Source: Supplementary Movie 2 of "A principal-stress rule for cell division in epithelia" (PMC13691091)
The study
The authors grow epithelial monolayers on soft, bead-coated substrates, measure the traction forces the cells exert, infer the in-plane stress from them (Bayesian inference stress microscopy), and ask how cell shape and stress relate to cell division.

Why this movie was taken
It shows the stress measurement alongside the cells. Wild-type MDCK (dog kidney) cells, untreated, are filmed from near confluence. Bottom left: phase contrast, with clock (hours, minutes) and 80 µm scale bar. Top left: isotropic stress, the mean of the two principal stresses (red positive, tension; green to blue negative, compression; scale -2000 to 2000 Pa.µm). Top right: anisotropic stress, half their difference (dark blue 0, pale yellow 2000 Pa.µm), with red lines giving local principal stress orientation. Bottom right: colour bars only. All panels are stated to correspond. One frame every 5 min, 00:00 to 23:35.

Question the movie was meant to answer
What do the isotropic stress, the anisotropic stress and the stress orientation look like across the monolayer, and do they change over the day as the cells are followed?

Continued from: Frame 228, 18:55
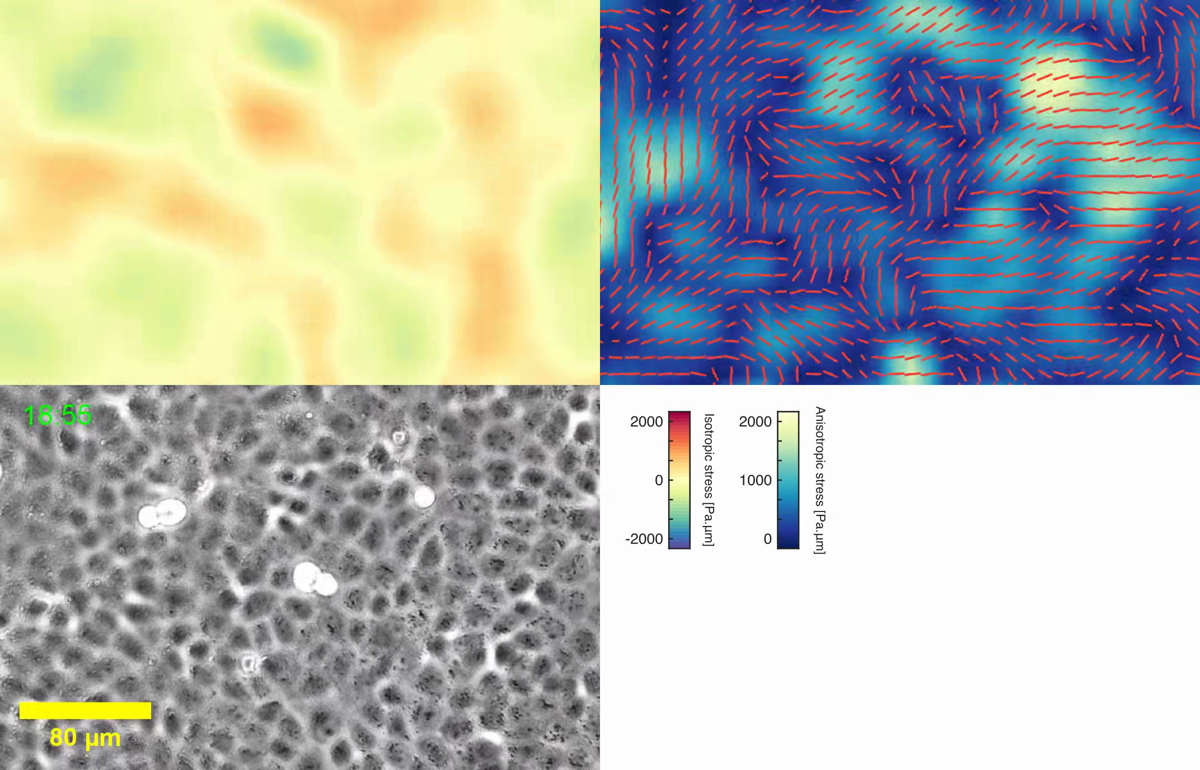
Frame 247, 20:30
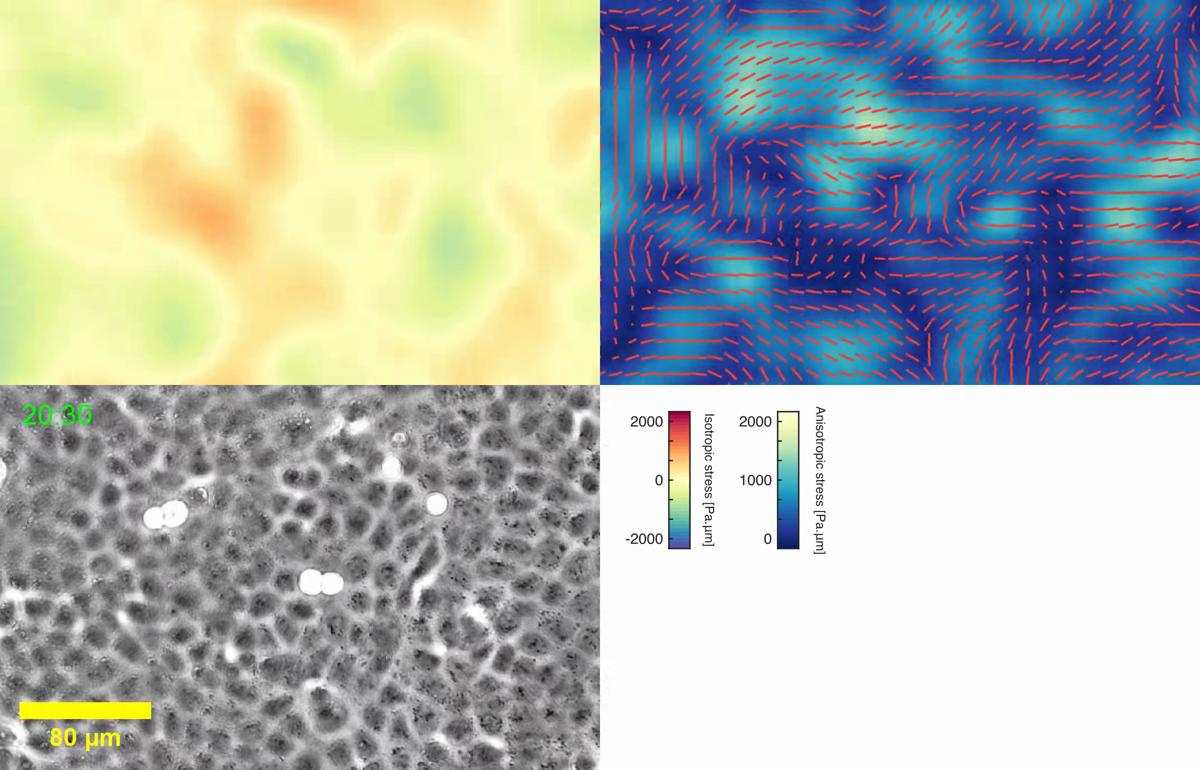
The sheet is handing load from its right-hand band to a central group while neighbouring cells become squeezed. The band weakens by about 19:25, its lower part briefly rebuilds near 20:00, then fades. The left-central focus strengthens and joins the upper-central one by 20:30, while tension farther left declines.

An oblique directional domain lengthens across the upper centre, mostly from 20:00. Strong horizontal pull contracts toward the right edge, so aligned pulling is probably being redistributed.

Two squeezed pockets form beside the failing band. Near the upper one, a dark, shrunken cell is replaced by a bright body at about 19:05, probably an extrusion; the pocket deepens mostly between 19:10 and 19:20, just afterwards. At the lower one, a cell divides at about 19:10 and a second close by at about 20:10. Local tension of about 250 Pa·µm vanishes within 10 minutes of the first division, and compression grows from about 19:50, before the second. Added cells could therefore feed this squeeze. A narrow, dark, steeply elongated cell persists between the pockets.

Two further cells divide, in the upper left at about 19:05 and near the upper edge at about 20:25. The lower-central granular body disappears while moderate tension remains nearby, consistent with shedding without lasting load loss.

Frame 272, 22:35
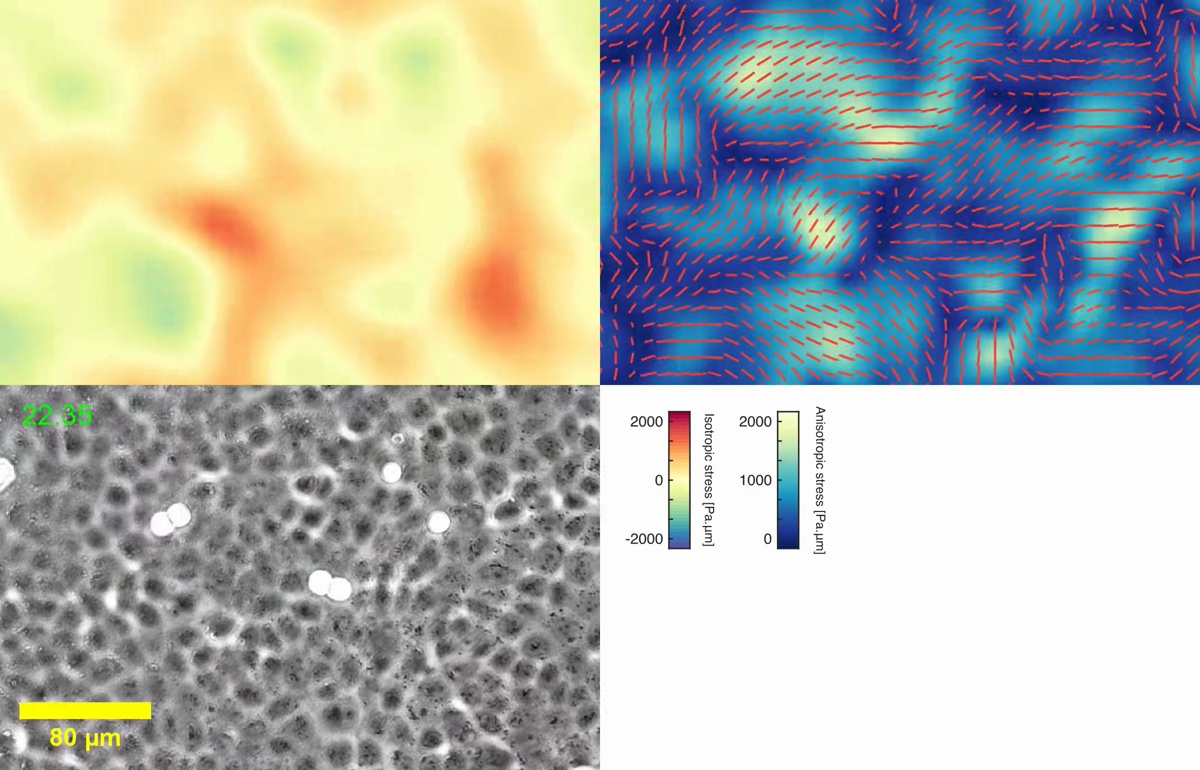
The sheet is gathering load into two strong groups, left-central and lower right. The left-central and upper-central groups first curl around a slack core by about 21:15, so the junction seen at 20:30 becomes a ring. The ring then fades while its lower part strengthens from about 22:00. Directional pulling rises with this focus and turns strong, though below the top of the scale, on a steep oblique axis, again suggesting one set of aligned pulls drives both.

At lower right, tension grows mostly after 22:00 among polygonal cells with no obvious rounding, so active contraction or substrate pulling is likelier than a shape change. Nearly horizontal pulling rebuilds above its core.

The neighbouring right-hand squeeze disappears by about 22:00 as the daughters of the 20:10 division and the narrow dark cell settle among their neighbours. Reintegration could have released it, though the order is unclear. Two more cells divide, near the upper right at about 20:40 and on the left at about 21:10. The lower-left pocket, a few cells below the second, deepens from about -350 to -600 Pa·µm between 21:10 and 21:20, then persists, so division may have added to a squeeze already present. The two-lobed bodies remain unintegrated.

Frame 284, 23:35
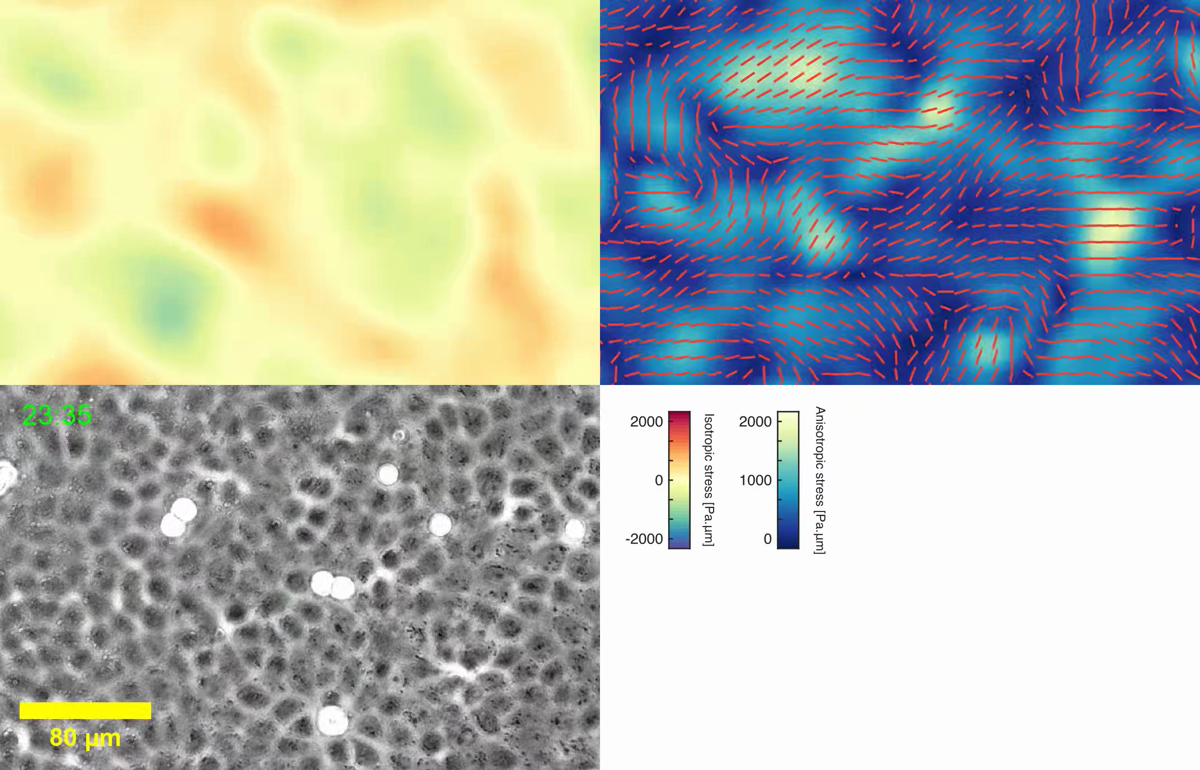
The sheet is unloading both of its strong groups as a broad region between them becomes squeezed. The left-central focus loses total and directional tension together, supporting one set of aligned pulls behind both; a cell inside it rounds up and divides at about 22:50–22:55, so division may hasten this unloading. At lower right, by contrast, tension falls mostly after 22:55 while the nearly horizontal pull above it strengthens through 23:15, so falling load again does not mean weaker direction. The broad squeeze is clear by 22:55. A cell near its upper part splits at about 22:40, and local stress falls from near zero to about -280 Pa·µm by 23:05, so this squeeze follows a division. Another cell divides at upper right near 23:05.

At lower center, a polygonal cell is ringed by bright borders at 23:05 and becomes a compact, bright body by 23:15–23:20, the clearest extrusion so far. In MDCK sheets, brighter junctions have been seen minutes before extrusion, as the cell loses volume (PMC12571905). Stress at the site had already drained from tension to near zero, without deep compression.

Over the day, stress stayed patchy and never settled: groups exchanged load over tens of minutes to hours, while some axes outlasted their tension and cells kept dividing.

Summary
This MDCK sheet works as a coupled, active material that keeps proliferating. Its cells probably generate force by actomyosin contraction and crawling, share it through junctions and pass it to the substrate. At 00:00 elongated cells lay among compact ones, and anisotropy was near the top of its scale over about 40% of the sheet. Isotropic stress was usually smaller there, so many cells were pulled along one axis and squeezed across it. Groups several cells wide then traded load over tens of minutes to hours. A right-hand focus rebuilt repeatedly, with its highest values around 02:00–03:00 and again at 10:30–11:25, and had faded by 17:30. A central chain formed by 14:50, peaked near 16:00 and unloaded around 17:45–18:00, before moderate groups rose and fell until 23:35. Over the day, cells rounded, split and left pairs of small, dark daughters across a bright border at least 40 times, most often between 05:00 and 10:00. Cell number in the field rose from roughly 180 to 260 as cells became smaller and less elongated. A few cells were probably extruded, most clearly at 07:20–07:45 and 23:05–23:20. Stress never settled but weakened overall.

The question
The movie answers this clearly for the imaged field. Isotropic stress is a patchwork of tensile groups and compressed pockets that strengthen, merge and disappear; compare 04:00, 08:55, 16:15 and 23:35. Anisotropic stress is also patchy; its field average falls from about 1500 Pa·µm at 00:00 to 650 by 08:55 and about 500 at the end, with a slight rebound near 16:15. Orientation is shared across many cells and turns sharply between domains. Some domains reorient, while a nearly horizontal axis keeps returning on the right in all five frames. Around 46 divisions, local isotropic stress was on average about 130 Pa·µm above the field mean 15 minutes before the split, began to fall as daughters separated, and was about 170 below it half an hour later. It fell at 40 of the 46 sites, far more than at random sites, and the fall faded about 50 µm away. This is one field without a perturbation, so it shows a local association, not what stress does to division.

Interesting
1. *Division is followed by a local switch from tension to compression.* Rounding cells may release the substrate, and two daughters then share one cell's space. I am confident of the drop in this field but unsure whether tension favours division. Repeating this with marked mitoses in many fields, and in sheets with mitosis blocked or triggered locally, would test it.

2. *The sheet quiets as it fills up.* Apparent cell movement falls from more than 2 µm/h in the first hours to about 1 µm/h by 09:00, alongside anisotropy. Crowding may reduce crawling or aligned contraction. I am confident in the decline but unsure of its cause. Seeding at different densities, with and without blocked proliferation, would test this.

3. *Stress direction can outlast tension.* On the right, the axis survives repeated load loss, perhaps through aligned actin or adhesions. I am moderately confident in its persistence, but a field-edge effect is possible. Live actin imaging, larger fields and repeat inference on cropped fields could separate these explanations.

